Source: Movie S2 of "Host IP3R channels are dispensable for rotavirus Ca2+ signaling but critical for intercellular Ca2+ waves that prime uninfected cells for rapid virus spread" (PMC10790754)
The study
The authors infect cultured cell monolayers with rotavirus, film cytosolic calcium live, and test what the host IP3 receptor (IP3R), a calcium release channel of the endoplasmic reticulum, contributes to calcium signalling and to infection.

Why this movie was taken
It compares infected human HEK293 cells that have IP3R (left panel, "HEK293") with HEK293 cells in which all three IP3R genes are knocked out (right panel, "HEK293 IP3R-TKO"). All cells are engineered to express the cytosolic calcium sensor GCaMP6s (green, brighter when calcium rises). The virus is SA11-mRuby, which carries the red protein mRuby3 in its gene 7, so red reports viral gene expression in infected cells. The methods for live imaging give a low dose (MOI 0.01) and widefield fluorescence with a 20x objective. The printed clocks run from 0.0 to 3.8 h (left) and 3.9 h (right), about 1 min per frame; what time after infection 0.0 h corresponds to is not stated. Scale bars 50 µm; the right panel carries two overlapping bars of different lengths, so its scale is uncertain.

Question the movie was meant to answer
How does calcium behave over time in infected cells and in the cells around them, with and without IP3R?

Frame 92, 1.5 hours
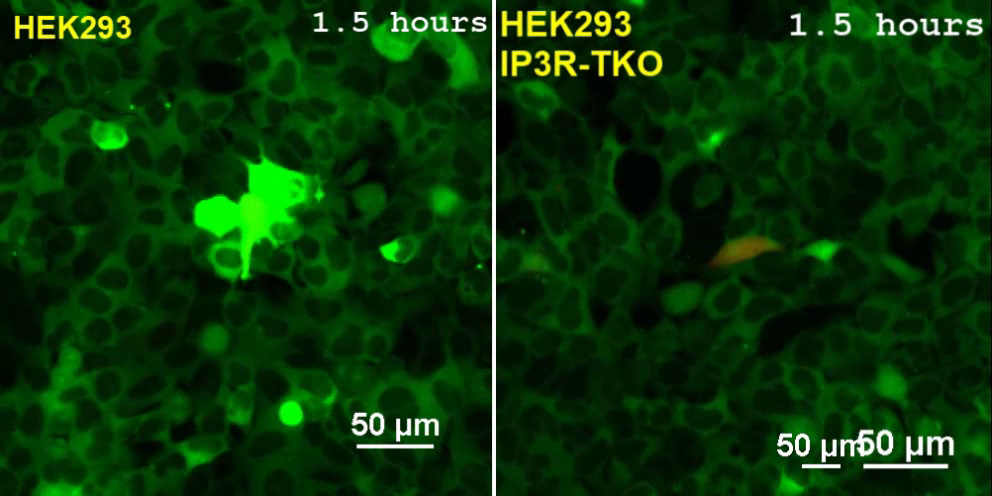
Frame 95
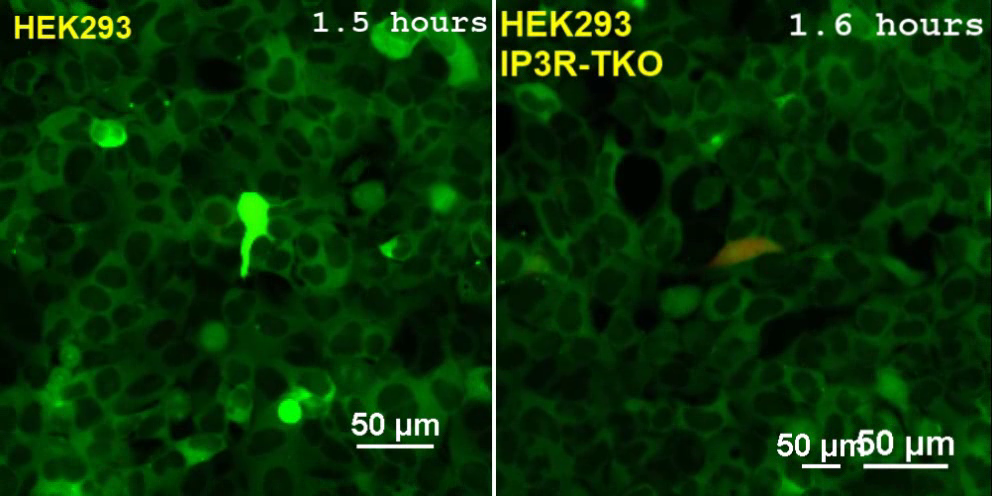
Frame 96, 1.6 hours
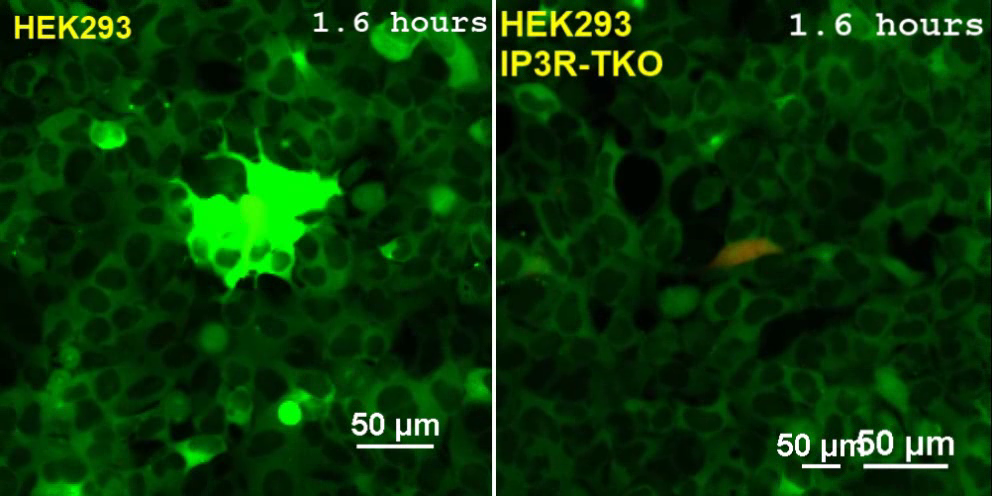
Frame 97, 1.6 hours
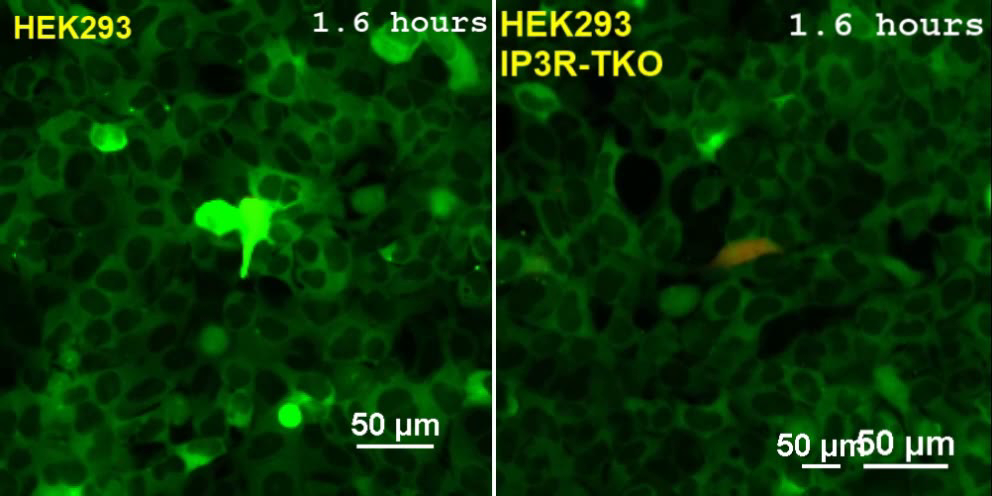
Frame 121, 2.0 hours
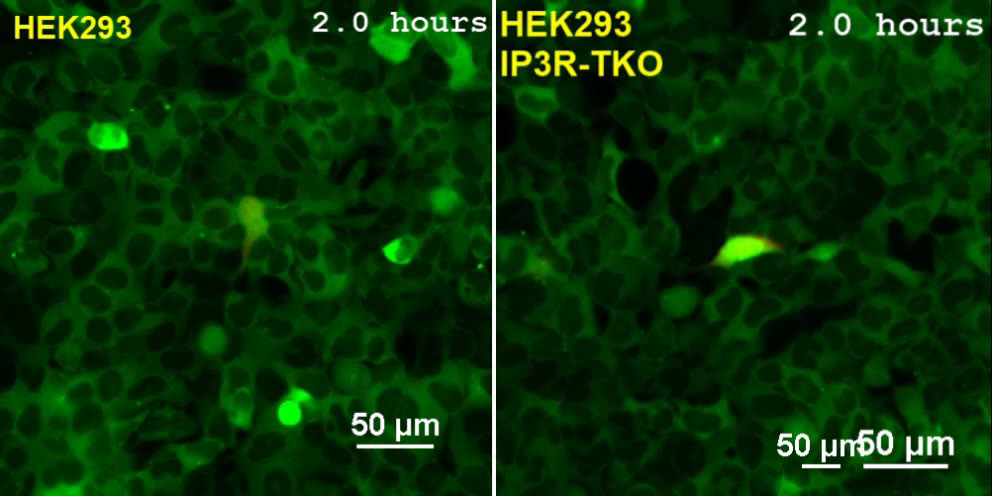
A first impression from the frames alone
The three widest shared calcium responses each follow a smaller one within minutes, which looks like facilitation rather than refractoriness. Seen: the wide response at frame 96 follows the frame 92 response after a visible return to rest. The wide response at frame 174 follows a shared flare about five minutes earlier (near 2.8 h). The widest, at frame 196, comes one frame after a narrow response in one neighbour at frame 195. Known: repeated agonist pulses usually meet partly emptied stores or desensitised P2Y receptors, so the second response is expected to be smaller. Inference: residual IP3, raised calcium sensitising IP3R, or clustered ADP release of growing size could make the second response wider. Counter-example within the movie: many responses are not followed by a wider one, and only three cases exist. A simple burst of independent releases is therefore not excluded.

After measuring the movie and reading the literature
Wide calcium flashes after small ones: mostly chance
Around one virus-infected human cell, two of the three widest calcium flashes in neighbouring cells came 4-5 minutes after a smaller shared flash and the third only after a faint flicker in one neighbour, an ordering that is not reliably beyond chance here or in four infected spots of a monkey cell line.

The tests that would decide this cannot be run on these movies: release of ADP was not imaged and identical paired doses were not given. What can be tested, the order and spacing of flashes, gives no reliable support for facilitation.

An infected HEK293 cell with IP3R repeatedly sets off brief calcium flashes in the cells around it. The first reader noticed that the three widest each followed a smaller one and proposed that neighbours had been primed.

The sequence is there in 2 of 3 cases. The widest flashes are frames 96, 174 and 196 (11,518, 11,885 and 13,968 px). Frame 96 comes 4 min after a flash of 6,399 px and frame 174 comes 5 min after one of 4,655 px, with dark neighbours between. Before frame 196 there is only a faint blush in one neighbour while the infected cell is already rising; the previous large shared flash was 22 min earlier.

Two pairs in one focus are weak evidence. The largest events in any series are nearly always preceded by something smaller; only the short interval is informative. Shuffling sizes over the observed times gives p from 0.007 to 0.31 as thresholds and windows change. In four MA104 foci (93-124 events by cut-off) wide events were preceded within 5 min in 7 of 12 cases against 4.2-4.6 expected, and no more than expected by chance at 10 min. The second of two close events was larger in 31 of 52, a lean but not a clear excess.

Some measurements go the other way. Pooling all five foci at 5 min gives p = 0.02-0.04, though this includes the discovery focus. At the strictest cut wide events are preceded (8 of 15) more than followed (1 of 15), p = 0.001, and p = 0.008 in MA104 alone; looser cuts give 0.08-0.26. This would fit an infected cell that builds up and then exhausts itself better than primed neighbours.

The anatomy agrees: a lower-right site joins the wide flash in 3 of 3 cases and a far-left site in 2 of 3, without lighting in the preceding frame. A larger dose explains this simply, but dose is inferred. Thirteen of 14 events are over by the next frame, so imaging each minute catches flashes at arbitrary phase. The same neighbours do fire again in 2 of 2 tight pairs, which excludes an absolute refractory period of 4-5 min for them, not relative refractoriness.

The paper plots what appear to be these wide flashes in Fig 1E and shows one in Fig 1D, calling them few and small. I found no order analysis in the passages read. Verdict: irregular release of varying size, about 70%; neighbour facilitation, about 8%.

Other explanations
1. Facilitation in neighbours (residual IP3, calcium sensitising IP3R), about 8%. For: the short-gap excess above; the same two neighbours respond more strongly in the second flash in 2 of 2 tight pairs (saturation limits this). Against: neighbours' green is at rest at frames 95 and 173; the third case lacks a real first response; sites that make the wide events wide were not lit beforehand (3 of 3 and 2 of 3 above). Residual IP3 or sub-threshold priming is untested.
2. Ramp within the infected cell, small leaks growing into one large release, about 13%. For: the cell stays raised between 92-96 and 169-174 and rises at 195; the strict-cut asymmetry. Against: equally raised (about 190) before narrow event 160, and low before the widest, 196. Release not imaged.
3. Sampling phase alone, about 6%. 195-196 may be one event cut in two, but 92/96 and 169/174 have 3-4 dark frames between.
4. Refractoriness, about 3% as sole account, untested for relative forms. At the strictest cut only 1 of 15 wide events is followed within 5 min (null 4.1), but 5-6 of 15 at looser cuts, equal to null; merging of decay frames biases this. Against an absolute refractory period of 4-5 min: the same neighbours fire again in 2 of 2 tight pairs.

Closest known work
Nearest opened: PMC10790754 (source). Same events; counts spikes per cell; no order-versus-size analysis in what I read.
PMC11740935 (opened by keyword passages): NSP4 viroporin activity drives rotavirus waves; treats frequency and virulence; no pairwise size analysis in the passages seen.
PMC7891116 (opened by keyword): commentary on the 2020 Science paper (ADP/P2Y1 waves); nothing on sequence in those passages. The Science paper itself did not come up in the searches and was not read.
PMC6312409 and PMC5640625 (abstracts only): periodic cochlear waves independent of extracellular ATP; mechanically evoked astrocyte waves. Different tissues and triggers.
Left as new: only the untested possibility of an ordered sequence, not established by these data.

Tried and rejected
Area against preceding gap, following gap, previous area and time at three intensity thresholds and several size cut-offs: significance depends on the cut, and no correction for the many tests was made. First MA104 analysis returned nothing; redone at half resolution with foci separated. S1 foci were separated only by frame centroid, so frames with two active foci are misassigned. Wide MA104 waves may be clipped at the field edge. Infected-cell level before an event did not clearly predict width. Sampling sketch in a check is arithmetic only. S3 could not give HEK293 response duration: MA104 under 50 µM ADP stays saturated to 120 s. Not run: a test restricted to single-focus, one-second data, which the movies do not contain.

